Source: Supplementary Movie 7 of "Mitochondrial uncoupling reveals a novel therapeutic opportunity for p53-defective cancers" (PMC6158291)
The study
The authors compare human HCT116 cancer cells with and without the p53 gene, and test how they respond to niclosamide, a drug that uncouples mitochondria, and to other compounds.

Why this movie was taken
It belongs to a set of live recordings of cytosolic calcium in p53+/+ and p53-/- cells given niclosamide, an inactive analog, the solvent DMSO, or FCCP, another known mitochondrial uncoupler. Here the cells are HCT116 p53+/+ and the compound is FCCP (from the supplement's list and the file order; the main text numbers the movies slightly differently). Cells were loaded for 30 min with the calcium dye Fluo-4 AM (green, brighter when calcium rises). Single panel, widefield microscope, 37 °C. The printed clock runs from 00:00 to 10:00, apparently min:s. For the other compounds, addition was 1 min after imaging began; the time is not stated separately for FCCP. Methods give one image every 10 s, but the file holds more distinct frames than that. Scale bar 20 µm.

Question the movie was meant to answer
Does cytosolic calcium change in p53+/+ cells when FCCP is added, and if so, when and in which cells?

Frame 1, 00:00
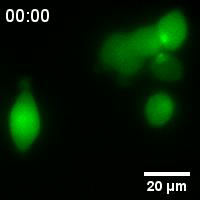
These HCT116 cells normally hold cytosolic calcium near 100 nM, thousands of times below the level outside. Plasma-membrane pumps expel calcium, SERCA pumps load it into the ER, and mitochondria take it up through their uniporter, drawn by the voltage that respiration builds across the inner membrane. FCCP carries protons across that membrane and collapses the voltage. Mitochondria should then stop buffering calcium and may release what they hold, while falling ATP could slow the pumps; FCCP can also act on other membranes. The experiment asks whether these p53-positive cells let cytosolic calcium rise or keep it in check.

The cells are probably still at rest, since the other compounds were added at 1 min. Their esterases have trapped Fluo-4 inside: a lone spindle-shaped cell is brightest, a rounded cell is intermediate, and a contacting group of roughly four ranges from bright to dim. Because Fluo-4 is not ratiometric, these differences may reflect dye loading, cell thickness or focus as much as calcium, so each cell must serve as its own baseline. Two cells in the group contain a bright spot near their facing edges, possibly dye caught in an organelle rather than a local calcium signal; a single frame cannot distinguish them.

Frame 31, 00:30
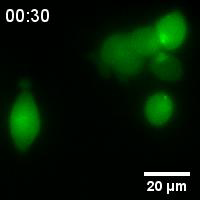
The spindle-shaped cell is probably lowering its cytosolic calcium after a rise that began before recording. Its Fluo-4 signal flickers near its starting level until about 00:14, then falls by 00:30 to roughly a fifth below where it began, fairly evenly through the cell body. A decline over tens of seconds fits SERCA and plasma-membrane pumps clearing a spontaneous or handling-induced transient, with still-energised mitochondria perhaps taking some up. The brightest cell in the group holds steady and the rounded cell gains a few percent, which argues against bleaching or lamp drift as the whole cause, though dye leakage or a small focus change in that one cell remains possible. So the earlier description of all cells as probably at rest does not fit this one, and 00:00 is a poor baseline for it.

The bright spots in the two grouped cells persist, favouring trapped dye over brief calcium release, and a small spot now appears near the rounded cell's edge, perhaps another dye-filled compartment coming into focus. No cell shows a strong rise, as expected if FCCP has not yet been added.

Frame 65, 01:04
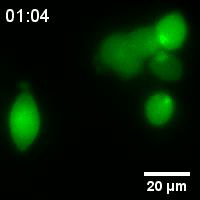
All the cells now begin to gain Fluo-4 signal together, probably the start of a shared rise in cytosolic calcium. The spindle-shaped cell keeps declining until about 00:50 and levels off, then jumps by about 30% between 01:00 and 01:04 throughout its body. Over the same 4 s the brightest grouped cell, the dim lower cell, the rounded cell and the blurred cells each gain about 11 to 14%.

The timing matches addition at 1 min, if FCCP followed the same schedule. FCCP collapses mitochondrial voltage within seconds, so mitochondria could stop taking up calcium and release their store. ATP loss slowing the pumps would probably take longer. Fluid addition itself could also stimulate the cells mechanically, or change the light path, and so similar a gain in sharp and blurred cells keeps an optical step possible. The empty background dims rather than brightens, however, and cell edges keep their sharpness, which argues against a stronger lamp or a focus shift. A sustained rise would favour a real calcium response.

The rounded cell's edge spot was strengthening before 01:00, so it probably reflects a dye-filled organelle moving or coming into focus.

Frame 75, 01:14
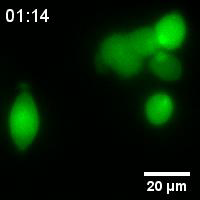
Cytosolic calcium is probably now rising in all the grouped cells and the rounded cell, with the spindle-shaped cell on a different course. Since 01:04 the dim lower cell and the outermost blurred cell each gain about a fifth more Fluo-4 signal, and the brightest and rounded cells about a seventh. The spindle-shaped cell peaks near 01:06 and slips back to its 01:04 level by 01:14, so a brighter lamp cannot explain the others. A focus shift is also unlikely, because sharp and blurred cells brighten together while their edges stay as sharp as before.

If FCCP went in at 1 min, this climb fits mitochondria losing their voltage, releasing calcium and no longer buffering leak from the ER or entry from outside. Stirring could still trigger some of it. FCCP can also acidify cytosol, but that would tend to dim Fluo-4. The spindle-shaped cell's quick rise and partial fall may be pumps answering a first release, or a separate reaction to the addition.

The bright spots stand out less as the surrounding cytosol brightens, again favouring trapped dye over local release sites.

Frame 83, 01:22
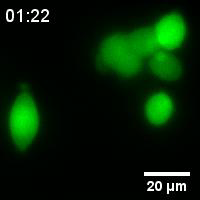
Cytosolic calcium probably continues to climb, with entry and release from stores still outpacing the pumps. Relative to their own levels, the dim lower cell and the two outer blurred cells gain most Fluo-4 signal over these 8 s, about 16 to 19%, and the rounded and brightest cells slightly less. The blurred cell touching the brightest one almost pauses. The spindle-shaped cell stays flat until about 01:20, then brightens by a tenth within 2 s, a second step after its early jump.

Each cell brightens throughout its body, and no front crosses it or passes to a neighbour. That fits a distributed source, such as many depolarised mitochondria losing calcium and no longer buffering ER leak, better than one local release site. About 20 s of continued rise makes a brief stirring artefact less likely, but without seeing the addition it does not prove uncoupling.

The rounded cell's edge spot now nearly merges with the brighter cytosol. The brightest cell is nearing the display ceiling, so further calcium rises there may be underestimated.

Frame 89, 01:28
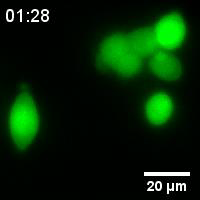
Cytosolic calcium rises faster now in most of the group, probably because release or entry has gained further on the pumps. The dim lower cell leads in proportion: its Fluo-4 signal gains about a fifth in 6 s and is now twice its level just before 1 min. The outer blurred cells gain almost as much, and the rounded cell about an eighth. Glare from the bright cell above should fade with distance, so it cannot easily explain a gain that reaches the lower cell's far edge. That cell's trapped-dye spot stands out less as the cytosol catches up.

The spindle-shaped cell gains only about 5%, so its supply and pumping may be closer to matched. The brightest grouped cell has more than a third of its body at the display ceiling, so its course can no longer be read well.

Cells that started together are thus drawing apart in how far they rise. If FCCP is acting, they probably differ in mitochondrial calcium load, ER leak or pump capacity; differences in baseline calcium and dye could also change the apparent gain.

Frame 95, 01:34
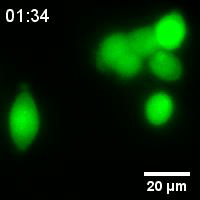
The grouped cells keep gaining cytosolic calcium, with supply still ahead of the pumps, while the spindle-shaped cell has stopped. The blurred cells and the dim lower cell gain about 13 to 17% in Fluo-4 signal over these 6 s. The gain extends to the blurred cell farthest from the saturated one, so stray light from that bright neighbour is a poor explanation.

The rounded cell also brightens, mainly before about 01:32, and slows as its centre nears the display ceiling. The spindle-shaped cell peaks near 01:30 and dims slightly by 01:34, so its pumping probably now matches or just exceeds supply.

More than 30 s of rise in most cells favours a sustained shift in calcium handling over a stirring transient. If FCCP is acting, lost mitochondrial buffering could be letting ER leak or outside entry accumulate, beyond what mitochondria themselves release; Fluo-4 cannot separate these sources.

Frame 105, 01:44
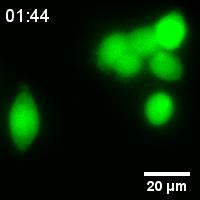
The blurred cells and the dim lower cell keep accumulating cytosolic calcium, while the spindle-shaped cell has probably reached a near balance between supply and removal. Fluo-4 signal rises 12 to 15% throughout the blurred and lower cells, mostly by about 01:40 and more gently afterwards; the lower cell is now about 2.6 times its level just before 1 min. The spindle-shaped cell stays flat, so a field-wide gain in light would not explain the difference. The rounded cell also changes little, but part of its centre is at the display ceiling, so a plateau is uncertain there, as in the brightest cell.

If FCCP is acting, a plateau could form as higher calcium drives the plasma-membrane pumps and SERCA harder, or as a finite mitochondrial store runs down. Neither the spindle-shaped nor the rounded cell clearly recovers, so the pumps are probably holding a raised level rather than restoring rest. The trapped-dye spot in the lower cell stays put, with no wave spreading from it.

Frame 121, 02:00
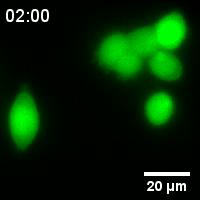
Cytosolic calcium has probably passed its peak in most cells, with removal now slightly ahead of supply. Fluo-4 signal turns down near 01:46 in the blurred cells and falls by about a tenth by 02:00; the rounded cell falls less, and its edge spot re-emerges as the surrounding cytosol dims. The brightest cell's centre is still at the display ceiling, but its margin, which stays readable, also dims by about a tenth. The dim lower cell slips only slightly after peaking near 01:48. The spindle-shaped cell instead brightens by about 8%, so bleaching or a weaker lamp cannot explain the whole pattern.

If FCCP is acting, a finite mitochondrial store may be running down while SERCA and plasma-membrane pumps respond to the raised calcium. Depolarised mitochondria could take up little, so the decline would depend mainly on those pumps, perhaps powered by glycolytic ATP. Dye leakage or cytosolic acidification could also lower Fluo-4 signal. The earlier idea that pumps were merely holding a raised level no longer fits the rounded cell, and the spindle-shaped cell's near balance was temporary.

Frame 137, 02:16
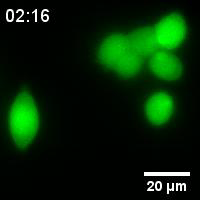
Calcium removal now outpaces supply in every grouped cell and in the rounded cell, so the decline has probably become a shared recovery phase. Fluo-4 signal falls by about a tenth in the blurred and rounded cells and by half as much in the dim lower cell, which had been nearly flat. The brightest cell comes almost entirely off the display ceiling, so the fall already seen at its margin can now be followed across its body. The spindle-shaped cell holds level, its highest point near 02:10, which argues against a uniform loss of light, though not against dye leakage or acidification differing between cells.

The fall is even within each cell and takes tens of seconds, fitting SERCA and plasma-membrane pumps working throughout the cell as the source wanes. If FCCP is acting, these pumps probably still have enough ATP, possibly from glycolysis. The spindle-shaped cell may still have supply and removal matched at a raised level, but its unstable start leaves no clean baseline.

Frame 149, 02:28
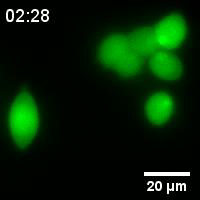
All the cells are now lowering their cytosolic calcium, and the brightest grouped cell does so fastest. Its Fluo-4 signal falls by about an eighth in 12 s through most of the cell body, and its bright spot reappears at the edge facing its neighbours, where it was before the rise. The rounded cell also dims and its edge spot stands out more. Spots that keep their places as the surrounding cytosol brightens and then fades fit dye caught in compartments that do not follow cytosolic calcium, rather than release sites.

The spindle-shaped cell now slips by about 7%, so its raised level was probably not a lasting balance. The blurred cells and the dim lower cell lose a similar share, 8 to 10%. With every cell falling at nearly the same relative pace, no cell serves as a control against bleaching or dye leakage. If FCCP is acting, SERCA and plasma-membrane pumps probably still outpace leak and entry without much help from mitochondria, implying that ATP has not run out.

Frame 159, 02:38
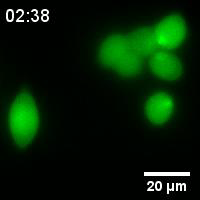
All the cells are now lowering their cytosolic calcium together, with pumping still ahead of release and entry. The Fluo-4 signal falls by about 7 to 11% over these 10 s in every cell, sharp or blurred, bright or dim. The spindle-shaped cell's earlier slip has become a clear decline, so it has joined the recovery late.

The trapped-dye spots in the brightest and rounded cells stand out more sharply as the surrounding cytosol dims. Simple bleaching should weaken spot and cytosol in similar proportion, so this contrast favours a change confined to the cytosol: falling calcium, or perhaps dye being exported.

If FCCP is acting, the smooth fall without renewed spikes suggests a finite store is running down while SERCA and plasma-membrane pumps keep working. Acidification of the cytosol by the uncoupler could also produce such a shared dimming, and Fluo-4 alone cannot exclude it.

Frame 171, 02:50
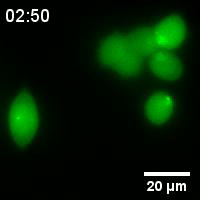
All the cells continue to lower their cytosolic calcium, probably with pumping still ahead of supply. Fluo-4 signal slips evenly through each cell body, by about a tenth in most cells including the dim lower one and least in the blurred cell touching the brightest, with no renewed rise.

The bright compartments are now changing as well. From about 02:42 the rounded cell's edge spot resolves into small puncta whose arrangement shifts within a few seconds, and the brightest cell's spot looks more granular. These are probably dye-filled vesicles, perhaps endosomes or lysosomes, moving along the cytoskeleton or coming into focus. The single edge spot described earlier was therefore probably an unresolved cluster.

A small spot also stands out in the spindle-shaped cell, clearly only at 02:50. It could be another vesicle drifting into focus; a local calcium release is possible, but its persistence is untested and no wave spreads from it. If FCCP is acting, motion of such vesicles would suggest that some ATP remains, though passive drift could look similar.

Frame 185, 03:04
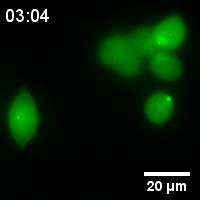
All the cells keep lowering their cytosolic calcium at a slow, smooth pace, probably because pumping still slightly outpaces leak and entry. Fluo-4 signal slips throughout each cell body, in the sharp cells as well as the blurred ones, with no renewed spike or wave. If FCCP is acting, its calcium response remains a single rise and gradual recovery so far, although bleaching, dye leakage or acidification could add to the fade.

The small spot in the spindle-shaped cell persists for the whole 14 s and barely moves. Local calcium puffs typically fade within about a second, so this spot is much more likely a dye-filled vesicle than the release event left open at 02:50.

In the rounded cell, the puncta form a short streak and then gather into one compact spot by about 03:02, while the cytosol keeps dimming. Vesicles are probably clustering or overlapping in the line of sight; their movement could be motor-driven or passive, so it says little about remaining ATP.

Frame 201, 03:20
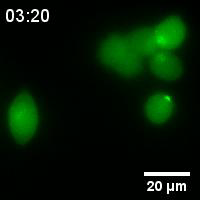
All the cells keep lowering their cytosolic calcium, probably because SERCA and plasma-membrane pumps still run slightly ahead of leak and entry. Fluo-4 signal fades gently throughout each cell body, in the blurred and dim lower cells as well as the brighter ones. If FCCP is acting, no second release has followed its first rise, although bleaching, dye leakage or acidification could still contribute to so uniform a fade.

The dye-filled compartments follow their own course. The rounded cell's compact spot stretches into a short streak along the cell edge by about 03:16 and remains elongated, so the gathering noted at 03:04 was temporary; a few vesicles are probably shifting beneath the membrane or rotating in the line of sight. The spindle-shaped cell's spot is lost by 03:08 without a surrounding flash. Its vesicle probably drifted out of focus, though dye escaping from it would look similar.

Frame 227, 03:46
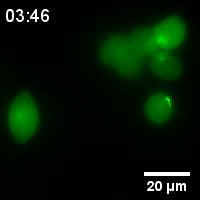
The blurred cells and the dim lower cell have brought cytosolic calcium back close to where it stood before the rise, probably with pumping still just ahead of leak and entry. Over these 26 s Fluo-4 signal fades most in the lower cell, by about a fifth, then in the rounded and blurred cells, and least in the spindle-shaped and brightest cells, with no new rise or wave. The rounded and brightest cells are now about a quarter below their levels just before 1 min, so calcium recovery alone may not explain their fade: dye leakage, acidification or bleaching probably contributes. As the lower cell's cytosol dims, its trapped-dye spot stands out again, much as the brightest cell's did earlier. If FCCP is acting, its effect remains one rise and a slow recovery.

The rounded cell's bright structure keeps remodelling without the surrounding cytosol flashing: it lengthens along the cell edge by 03:32, breaks into two or more puncta at 03:36, looks compact at 03:42, then forms a thin curved streak by 03:46. A vesicle cluster still fits, but the curved form also allows a flexible tubule, perhaps endosomal or a dye-loaded mitochondrion, turning in and out of focus.

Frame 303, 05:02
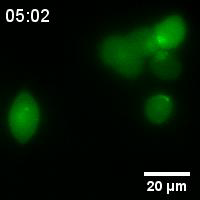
The cells probably reach a new calcium balance at different levels, and two of them turn slightly upward. Over these 76 s Fluo-4 signal fades by about a quarter in the dim lower cell, a sixth in the rounded cell and a tenth in the outer blurred cells. The brightest and spindle-shaped cells instead bottom out near 04:20 to 04:30 and regain up to a tenth by 05:02, so leak or entry may again be slightly ahead of pumping there. No second shared rise appears. Every cell now sits below its level just before 1 min. If FCCP is acting, recovery has continued without renewed mitochondrial buffering, though dye leakage, bleaching or acidification probably contributes to this undershoot.

The lower cell's compact spot broadens by about 04:00 into a rounded patch several micrometres across, which persists as its cytosol dims. It could be a swollen dye-filled compartment, a vesicle cluster or a small membrane bleb; defocus could also widen it, so swelling is unproven.

A spot reappears in the spindle-shaped cell by 04:00, fades near 04:36 and returns, favouring a vesicle moving through focus over the dye escape considered earlier. The rounded cell's streak keeps rearranging along the edge, then weakens to a faint arc.

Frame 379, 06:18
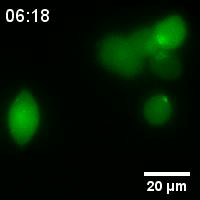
The spindle-shaped cell is probably raising its cytosolic calcium again, slowly and on its own. Its Fluo-4 signal climbs by about a quarter throughout the cell body over this interval, strongest in the thick middle, with no wave crossing it. The brightest grouped cell and the dim lower cell hold, and the rounded and outer blurred cells gain no more than about 5%, so a stronger lamp cannot explain the rise; a focus change in that one cell could contribute. The near balance suggested at 05:02 does not hold here. If FCCP is acting, leak or entry may be overtaking pumps no longer helped by mitochondria, perhaps as ATP falls, but this cell's unstable start makes spontaneous drift equally plausible.

Its spot is joined by a second by 05:52, then one lies nearer the upper tip at 06:04 and is lost by 06:18, fitting mobile vesicles. The rounded cell's arc breaks into puncta, then gathers into a compact spot, while its cytosol shows no flash.

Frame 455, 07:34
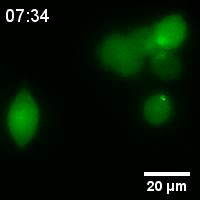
The spindle-shaped cell probably stops gaining calcium and starts to lower it, with pumping again slightly ahead of leak and entry. Its Fluo-4 signal creeps up a few percent more until about 06:45, then falls, reaching about a tenth below its 06:18 level by 07:34. The rise noted at 06:18 therefore did not become a runaway overload, which weakens the idea that falling ATP was disabling its pumps. Its edges stay about as sharp as before, so focus is not an obvious cause. The brightest, rounded, blurred and dim lower cells nearly hold their levels, with no second shared rise. If FCCP is acting, their pumps probably balance the calcium supply even with little mitochondrial buffering, though Fluo-4 cannot tell whether they are back at rest.

The rounded cell's compact spot weakens to a faint arc around 06:56 to 07:08, then returns by 07:20 in nearly the same place on the edge. The cytosol stays steady throughout, favouring dye-filled vesicles moving through focus over calcium release.

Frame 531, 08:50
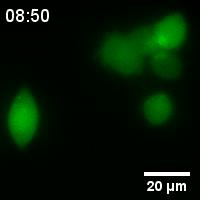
The spindle-shaped cell probably raises its cytosolic calcium again, so the decline at 07:34 did not last. Its Fluo-4 signal dips slightly at first, then climbs by about a fifth from about 07:50 to 08:36 throughout the cell body and slips by 08:50, with little change in outline and no wave. The brightest, blurred and dim lower cells nearly hold, which argues against a stronger lamp. Slow rises and falls suggest that supply and pumping are shifting back and forth rather than the pumps failing. If FCCP is acting, weak mitochondrial buffering may make such drift larger, but this cell was already unstable at the start.

The rounded cell keeps its compact edge spot until about 08:44 and loses it by 08:50, when its cytosol looks slightly brighter. Spots in the brightest and lower cells also soften, so a small focus change is likelier than calcium release, though dye escaping from the vesicles remains possible.

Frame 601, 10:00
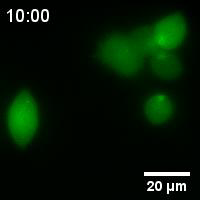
The spindle-shaped cell's cytosolic calcium probably keeps drifting. Its Fluo-4 signal dips by 09:02, climbs throughout the cell body by about a third until about 09:44, then slips by 10:00. Each swing reverses within a minute, which fits supply and pumping trading the lead better than pump failure, though small focus changes could contribute. The dim lower cell creeps up by nearly a tenth and the brightest cell slips, but no second shared rise appears.

The rounded cell's edge spot is back within seconds of 08:50, brightens by 09:24 and broadens by 10:00, while its cytosol barely changes. Dye escape, left open then, is now unlikely; vesicles probably left focus and returned.

Over the whole recording, these p53-positive cells show one calcium rise that begins together within seconds of 01:02, peaks between about 01:40 and 01:50 in the rounded and grouped cells and near 02:10 in the spindle-shaped cell, and recovers over the next two minutes or so. If FCCP was added then, the cells cleared the calcium load despite losing mitochondrial buffering. The lower cell undershot and has crept back to its early level, so bleaching or dye loss cannot be its whole story.

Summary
Cells keep cytosolic calcium low by pumping it into the ER and out across the plasma membrane, while energised mitochondria buffer it. FCCP collapses the mitochondrial voltage, so stored calcium may escape and buffering fail; in heart cells it raises Fluo-4 calcium even with the ER store emptied and no external calcium [PMC3857829]. The spindle-shaped cell was already unsettled, its signal falling from about 00:14 to 00:50. Between 01:02 and 01:04 every cell, sharp or blurred, began to brighten. The rounded cell levelled off near 01:40, the grouped cells peaked about 01:42 to 01:48 and the spindle-shaped cell near 02:10. Peaks were about 1.7 to 2.6 times the level just before 1 min, highest in the dim lower cell, with saturation hiding the brightest cell's true peak. By 02:28 all were falling, and the blurred and lower cells were back near their early level by about 03:45 to 04:00. All then undershot, by about a tenth in the outer blurred cells and more than a third in the rounded cell. Afterwards the lower cell crept back to its early level, while the spindle-shaped cell wandered slowly. Pumps probably cleared the load without mitochondrial help. Dye loss, bleaching or acidification may have contributed to the undershoot, but irreversible loss cannot explain the part that came back.

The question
Yes, with limits. Cytosolic calcium probably rises in all these p53+/+ cells from about 01:02, then recovers. Edges stay equally sharp through the rise and the background does not brighten, so focus or lamp changes are poor explanations. Addition alone does something: with DMSO, p53+/+ cells gain 15 to 40% near 01:20, but are back near or below their early level by 01:44, when the cells here are 1.5 to 2.6 times theirs. The inactive analog gives less than 10% at that time. So only the early part of this rise could be handling, and the large sustained part probably reflects FCCP. FCCP in the p53-null recording gives a similar size of rise (about 1.9 to 2.6 times), starting more abruptly and also recovering by about 03:46, so p53 is not needed for this rise and does not block it. Each condition is one field with few cells, the addition time is not shown, and Fluo-4 is not ratiometric. Control cells also flare or drift singly, as the spindle-shaped cell does here, so its wandering cannot be credited to FCCP.

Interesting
The spindle-shaped cell draws in its thin process. The process is fading before 1 min, retracts further through the rise and is gone by 03:46; the cell's whole length goes from 26 to 28 µm to about 23.5 µm, then regains about 25 µm. An early start means the calcium rise did not trigger it, though calcium-driven contraction or ATP loss could have added to it. Confidence is moderate for the shape change and low for the cause. Membrane and actin markers, with myosin inhibition, would test it.

The dim lower cell shows the largest relative rise, about 2.6 times, and loses half of it only by about 02:54, against 02:28 in the rounded cell. It may differ in store content or clearance, or simply start with lower calcium. Confidence is moderate. Ratiometric dye with a mitochondrial voltage probe, with or without external calcium, would test it.

The rounded cell's bright structure changes between spot, curved streak and puncta, and sits farther around the edge by 10:00. Mobile dye-filled vesicles or a tubule fit. Confidence is high that it remodels, low on its identity. Lysosome, endosome and mitochondrial markers in confocal stacks would identify it.

